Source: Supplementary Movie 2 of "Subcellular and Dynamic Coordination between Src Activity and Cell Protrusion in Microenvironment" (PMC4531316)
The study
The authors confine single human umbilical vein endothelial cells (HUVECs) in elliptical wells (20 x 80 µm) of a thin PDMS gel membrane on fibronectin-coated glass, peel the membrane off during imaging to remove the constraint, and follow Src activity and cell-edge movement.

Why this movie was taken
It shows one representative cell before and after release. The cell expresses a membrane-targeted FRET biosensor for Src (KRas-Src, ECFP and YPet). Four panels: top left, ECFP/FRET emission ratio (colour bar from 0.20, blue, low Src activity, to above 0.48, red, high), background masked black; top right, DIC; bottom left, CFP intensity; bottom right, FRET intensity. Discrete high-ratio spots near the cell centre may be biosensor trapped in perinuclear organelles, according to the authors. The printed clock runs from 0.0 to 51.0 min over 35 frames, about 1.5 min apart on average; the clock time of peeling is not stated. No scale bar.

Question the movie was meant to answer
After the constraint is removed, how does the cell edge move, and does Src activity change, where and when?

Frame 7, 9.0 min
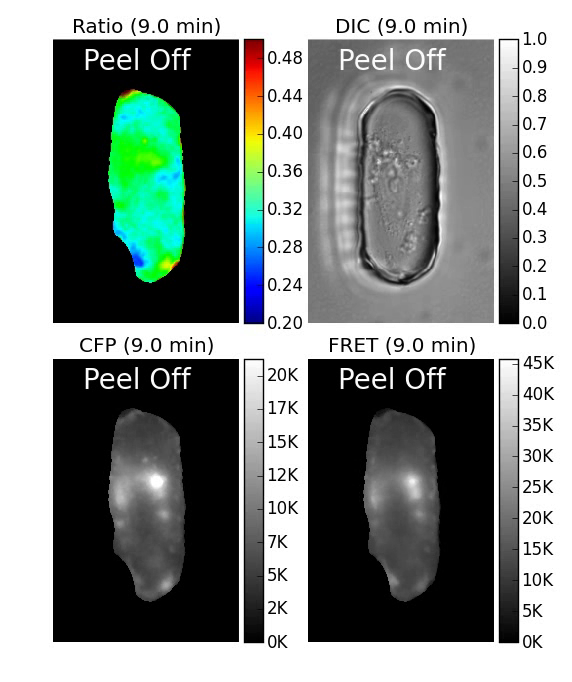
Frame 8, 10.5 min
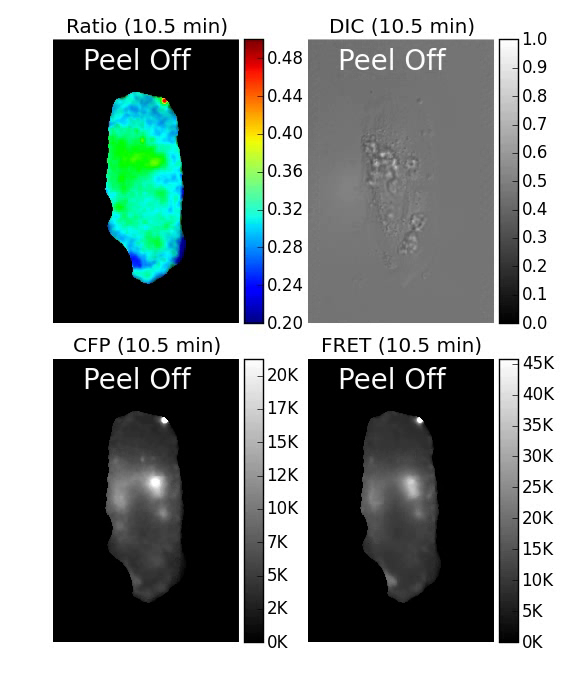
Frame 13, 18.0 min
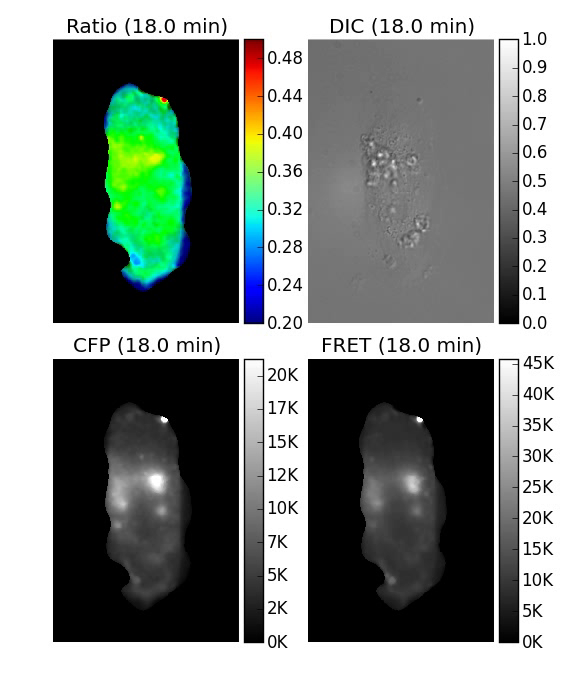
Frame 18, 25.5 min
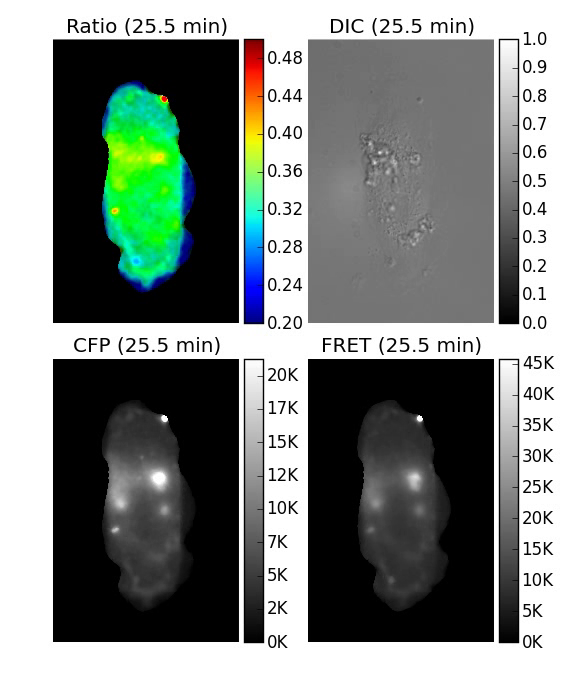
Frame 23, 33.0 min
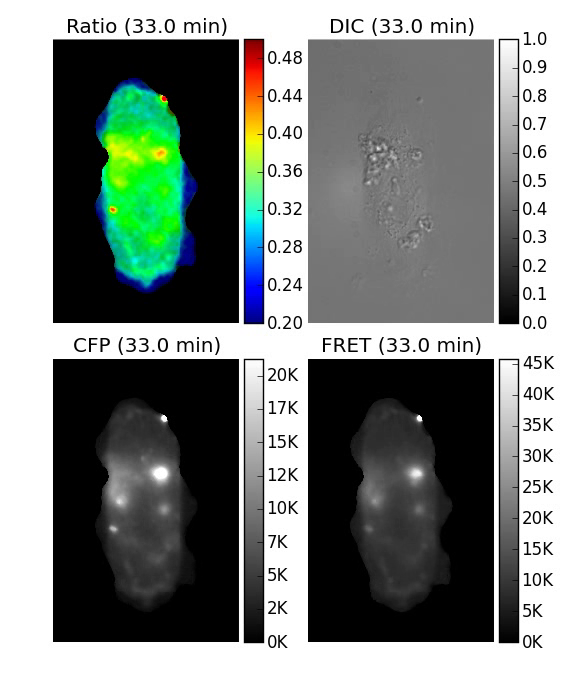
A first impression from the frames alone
The ratio and brightness border seems to follow the former well floor rather than the age of the membrane. Seen: from about frame 13 a steep drop in ratio (body about 0.33–0.36, lobes about 0.24–0.29) and in sensor brightness stays close to the confined outline for more than 30 min, while lobes grow beyond it. The notch that fills at about frames 20–23 is also newly covered by membrane, yet it reads about 0.31 and is brighter. By eye from the DIC rim, that notch lay inside the well, whereas the lobes lie outside it. Known: sensor free in the membrane should mix across a few micrometres within minutes. Inference: the border may mark a physical imprint rather than 'new membrane'. One option is a difference in fibronectin or PDMS residue between the exposed floor and the area the membrane had covered. Another is a step in cell thickness fixed by old adhesions and actin at the footprint. A substrate imprint would affect how Src at moving edges is read in any peel-off assay. Thickness plus background error remains the simplest competitor.

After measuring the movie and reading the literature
Low-Src lobes here mostly reflect dim signal
In one released cell the dim, low-Src-looking lobes begin at the old mould wall whatever their age, but most of the apparent Src drop is what a small constant excess in the FRET channel would give in dim regions, and why the lobes are dim was not tested.

Untested first: the background is masked, so the FRET offset could not be measured outside the cell. No thickness, fibronectin or inert-sensor control exists. In Movie 1, the only other movie, the offset account mostly fails. All claims below concern one cell.

After peeling (about frame 8) this cell stays put and sends out thin lobes. The first reader saw that the border between bright, high-ratio body and dim, low-ratio lobes stays near the old well wall, and that a notch inside the well fills with brighter membrane. This is confirmed. On the right the steepest CFP fall stays 1-2 pixels from the rim from frame 16 to 35 while lobes reach 8-13 pixels past the old edge. The notch lies inside the well. At equal age, new membrane inside is about twice as bright as outside, from 1-2 frames to 20-27 frames after coverage. Age does not set the border. It is not an exact rim lock: near the notch the gradient later passes about 5 pixels beyond the rim.

The ratio step is mostly explained by brightness. Body FRET against CFP is a line with a residue of about 15 grey levels at zero CFP; without using lobes it predicts their FRET (frame 35: 26.9 and 26.9), and subtracting the residue moves lobe/body ratio from 0.62 to 1.00. Lobe pixels fitted alone give a similar intercept in 5 of 5 frames (13.3-16.6), and 7 of 7 lobes at frame 35 lie nearer this line than a constant ratio. Against: 3 of those 7 keep a 5-10% lower corrected ratio; a fit to the dim half of the body leaves roughly 10%; the outermost 1-3 pixels leave the line. A small real Src drop is therefore open, and the source of the offset is inferred.

What remains is the brightness border. Thickness of the old wall-limited body is my preferred but untested cause. A substrate imprint is not excluded; Movie 1's front shows no step at its rim, and another silicone barrier left fibronectin intact.

In Movie 1 lobes hold more FRET than the body line predicts (81.4 against 72.9, frame 35), so this report does not overturn the paper's general Src result.

All seven figures were opened. The paper reports low ratio at protrusions, not the inside/outside contrast or an intensity check; the supplementary PP1 figure was unavailable. False gradients at thin edges are known (PMC8418531). Decisive tests: unmasked raw frames and a non-phosphorylatable sensor.

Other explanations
(a) Substrate imprint (fibronectin loss, PDMS or comb-polymer residue). For: twofold age-matched brightness difference across the rim. Against: Movie 1's front crosses its old rim without a step (1 of 1); the border near the notch later passes about 5 px outside the rim; a different silicone barrier left fibronectin intact (PMC5739469). Not excluded; 0.1.

(b) Genuine Src deactivation in lobes (authors; n = 3 cells each in Figs 5 and 7; text says PP1 inhibits the pattern). In Movie 2 as the main cause: 0.2. A smaller residual (5-10%) is open. In Movie 1 it remains a serious option: lobe FRET 81.4 at frame 35 against 72.9 from the body line and 70.1 from constant ratio, so a constant offset explains only about a quarter of the excess. A Src activity that itself scales with thickness could mimic the line, but would need to do so with the same intercept inside the lobes.

(c) New membrane not yet equilibrated. Against: inside-well membrane is bright at 1-2 frames, lobes remain dim after 20-27 frames. 0.05.

(d) Old actin or adhesion ring, with or without a thickness step. Untested; no actin channel; about 0.2, overlapping thickness.

(e) Drift, saturation. Drift about 2 px; bright pixels excluded from fits. Rejected. Frame 3's 383-px lower-left excess appears in that frame only and is treated as a transient, its cause unchecked.

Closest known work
Nearest: PMC8418531 (opened) shows false ratio gradients in thin cell edges from background errors and noise, using an inert sensor. Same mechanism class; no moulded footprint, different sensors. Left as new: only its probable application to this peel-off cell, and the rim-following brightness border.
PMC4531316 (source, opened): same cell, read as Src loss.
PMC2517613 (opened): KRas-Src diffusion 0.18 µm2/s in HeLa cells; no confinement.
PMC5739469 (opened): silicone barrier removal leaves fibronectin intact; another rubber and cell type.
PMC3585413, PMC8759655, PMC11626805: search results only, not opened.

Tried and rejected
Free-offset fit to the shown ratio: degenerate. Nearest-colour decoding: failed because colours are intensity-modulated. DIC phase correlation across peeling: dominated by the rim. Row-wise rim trace: failed, replaced by a hull. Transfer of the offset model to Movie 1: mostly failed. Dim-half body fit: lower intercept, leaves a residual. Pre-peel frames: intercept 18-24, different slope, more scatter.

